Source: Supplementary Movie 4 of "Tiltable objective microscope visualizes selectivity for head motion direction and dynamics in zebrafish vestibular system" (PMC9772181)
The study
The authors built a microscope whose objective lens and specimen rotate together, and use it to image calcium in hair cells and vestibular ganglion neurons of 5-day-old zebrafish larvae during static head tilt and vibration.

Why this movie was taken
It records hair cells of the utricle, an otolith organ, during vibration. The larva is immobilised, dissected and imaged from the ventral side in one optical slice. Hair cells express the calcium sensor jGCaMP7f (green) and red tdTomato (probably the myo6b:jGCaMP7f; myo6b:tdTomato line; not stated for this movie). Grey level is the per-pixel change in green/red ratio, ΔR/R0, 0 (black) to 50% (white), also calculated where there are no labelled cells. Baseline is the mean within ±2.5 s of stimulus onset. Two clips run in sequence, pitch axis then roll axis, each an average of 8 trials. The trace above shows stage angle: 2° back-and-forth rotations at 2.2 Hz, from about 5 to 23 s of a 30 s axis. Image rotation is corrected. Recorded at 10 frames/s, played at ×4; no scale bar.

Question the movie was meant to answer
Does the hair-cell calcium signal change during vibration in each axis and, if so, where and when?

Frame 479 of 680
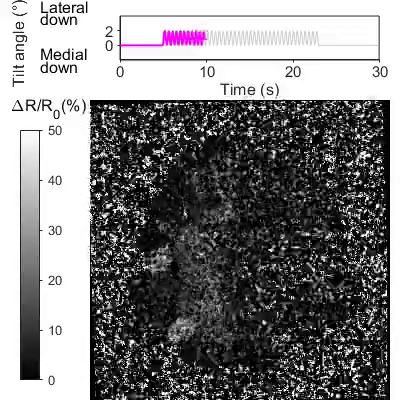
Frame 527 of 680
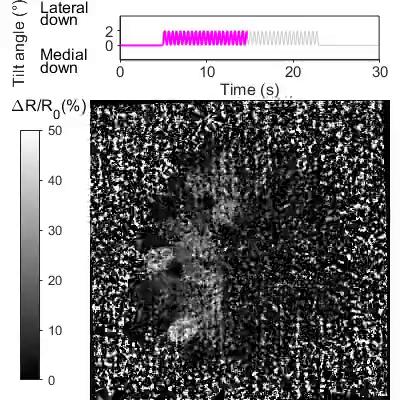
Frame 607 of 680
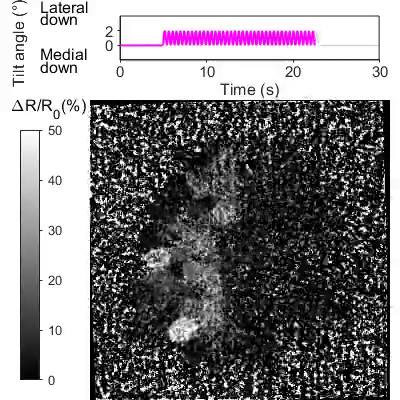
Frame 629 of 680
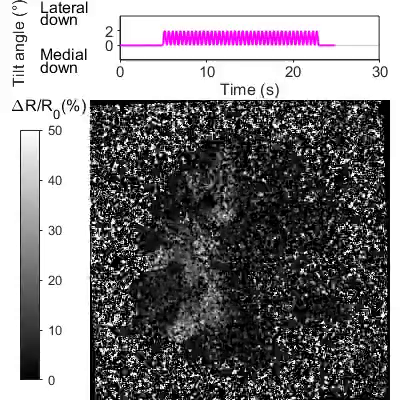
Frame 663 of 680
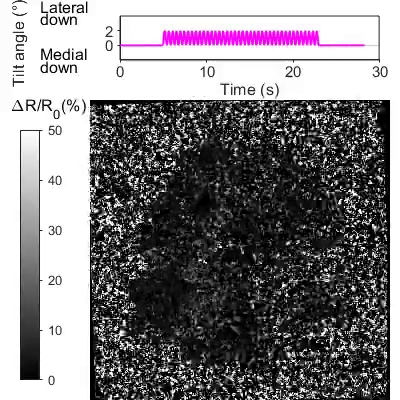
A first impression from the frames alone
Roll responses stop at a nearly straight medial border although responsive hair cells lie beyond it. Frames show the roll band ending abruptly along a line running rostrocaudally, and the line stays in place from about 14.7 s to the end of rocking. Longer rocking brightens cells on the lateral side without moving the border. Earlier notes report that many medial cells in this slice respond strongly to static tilt, so missing label or dead cells are unlikely. Other work places the larval striola in about the lateral half of the macula. Inference: the border may mark a functional switch in bundle mechanics, otolith coupling or adaptation, close to the medial striolar edge. A gradual fall in sensitivity would give a softer edge. Weaker medial label and the display floor could sharpen it artificially.

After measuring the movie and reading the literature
Side-to-side shaking activates only the lateral utricle
When a fish larva is shaken side to side, hair cells in the lateral part of a balance organ respond and most cells medial to a fixed line do not, a pattern the source paper already plots cell by cell and links to the vibration-sensitive zone called the striola.

The utricle senses head tilt and movement. Its hair cells fall into a striola, which favours fast motion, and an extrastriola, which favours tilt. The first reader saw roll responses stop at a nearly straight medial line with responsive cells beyond it.

What could not be tested comes first. This utricle carries no striolar marker, the movie gives no per-cell raw values, and nothing here measures bundle mechanics or adaptation. The cause is untested, and all measurements are from one slice of one utricle.

The edge is real but less complete than described. After correcting for the display floor, 7 of 10 rows show a step 8-20 pixels wide, at most about one cell, from 13-21% laterally to 2-4% medially. Three rows do not; in two of them the fit caught a bright lateral cell instead. The position holds in 8 of 8 time windows, moving no more than 3 pixels while the band brightens by 60-70%. The line jogs by about one cell at mid-macula. A simulated gradual decline with the movie's noise stays gradual.

Cells beyond the line do work. Best-direction static-tilt response rises across the line in 6 of 7 rows and is flat in one. Lateral-down tilt alone rises in 5, is flat in one and falls in one.

The paper's own cell map gives the count. Medial to a straight line, 32 of 36 cells are not roll-activated and 4 are. Of the 32, 20 are silent to both axes and 12, all rostral, respond to pitch only. So the line has two parts: rostrally it reflects bundle direction; in the middle and caudal macula it fits the end of the vibration-sensitive zone. Equating that with the striolar edge is an inference from marker images in other fish.

Against a sharp switch, roll amplitudes among the 38 activated cells are graded, and several medial-most activated cells are weak. A graded fall cut into steps by cell size remains possible.

The source paper contains the finding. Figure 3b shows these images, 3c and 3e classify every cell, 3f averages six utricles, and Figure 4 outlines the striola. The text attributes pitch-only cells to bundle polarity and lists the reader's mechanisms among its candidates. A later study, read in passages, finds few cells of mixed molecular identity, lying along this boundary. Only the numerical edge width and its stability are additional. They describe a known border and do not identify its cause.

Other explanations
1. Graded fall in sensitivity, cut into steps by cell size: about 0.08. For: graded amplitudes across the 38 activated cells, weak medial-most activated cells, a 2-3% medial shoulder, 3 of 10 rows without a clean step. Against: no decline within the band approaching the border in the aligned profile (13.0, 15.5, 16.9, then 3.2%), and sigmoid beats line and quadratic in 7 of 7 fitted rows.
2. Weaker medial label, noise or display floor: about 0.03. For: noise rises medially (5 to 9). Against: clipping-corrected step remains; simulated clipped gradient stays soft; pitch and tilt signals are detected medially.
3. Polarity alone for the whole border: about 0.03. For: fits the rostral part. Against: caudomedial cells respond strongly to lateral-down tilt (111-144% in rows 265-305) but only about 2% to roll vibration.
4. Focus or motion artefact: about 0.01. For: stripes during rocking. Against: artefact ΔR/R0 in Kaede neurons during vibration stays about ±5% (Supp. Fig. 1l,m), below the 13-21% band.

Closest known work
PMC9772181 (source; opened): nearest. Same movie, same border per cell, linked to a striolar marker. Left as new: only a numerical edge width and its stability over time, in one utricle.
PMC13196668 (passages opened): 5 dpf utricle divides into lateral cabp2b striolar and medial cabp1b extrastriolar halves; about 4% of cells double-positive, lying along the boundary. Molecular counterpart; no vibration data in the passages read.
PMC9420129 (passages opened): EM map of 91 hair cells separates striolar and extrastriolar by kinocilium/stereocilium ratio. Structural counterpart.
PMC5371610 (abstract only): striolar bundles weakly tethered, transient system.
PMC10682102 (abstract only): zonal transduction-gene expression in zebrafish ear.

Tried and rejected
Display clipping: tested by moment inversion and simulated gradient and step profiles, rejected. Circular sharpening by border alignment: fixed-column profile still steps, rejected. Dead or unlabelled medial cells: static tilt and pitch vibration detected there, rejected. Moving border: eight windows, rejected. Single continuous straight edge along the whole macula: fails in 3 of 10 rows and for 4 of 36 medial cells, narrowed. All-or-none switch: not supported by graded per-cell amplitudes. The clipping correction failed on the pitch pre-stimulus frames (implausible values), so pitch plateau values carry no baseline subtraction. Per-cell segmentation of the movie was not done; the cell counts are my reading of Fig. 3e.

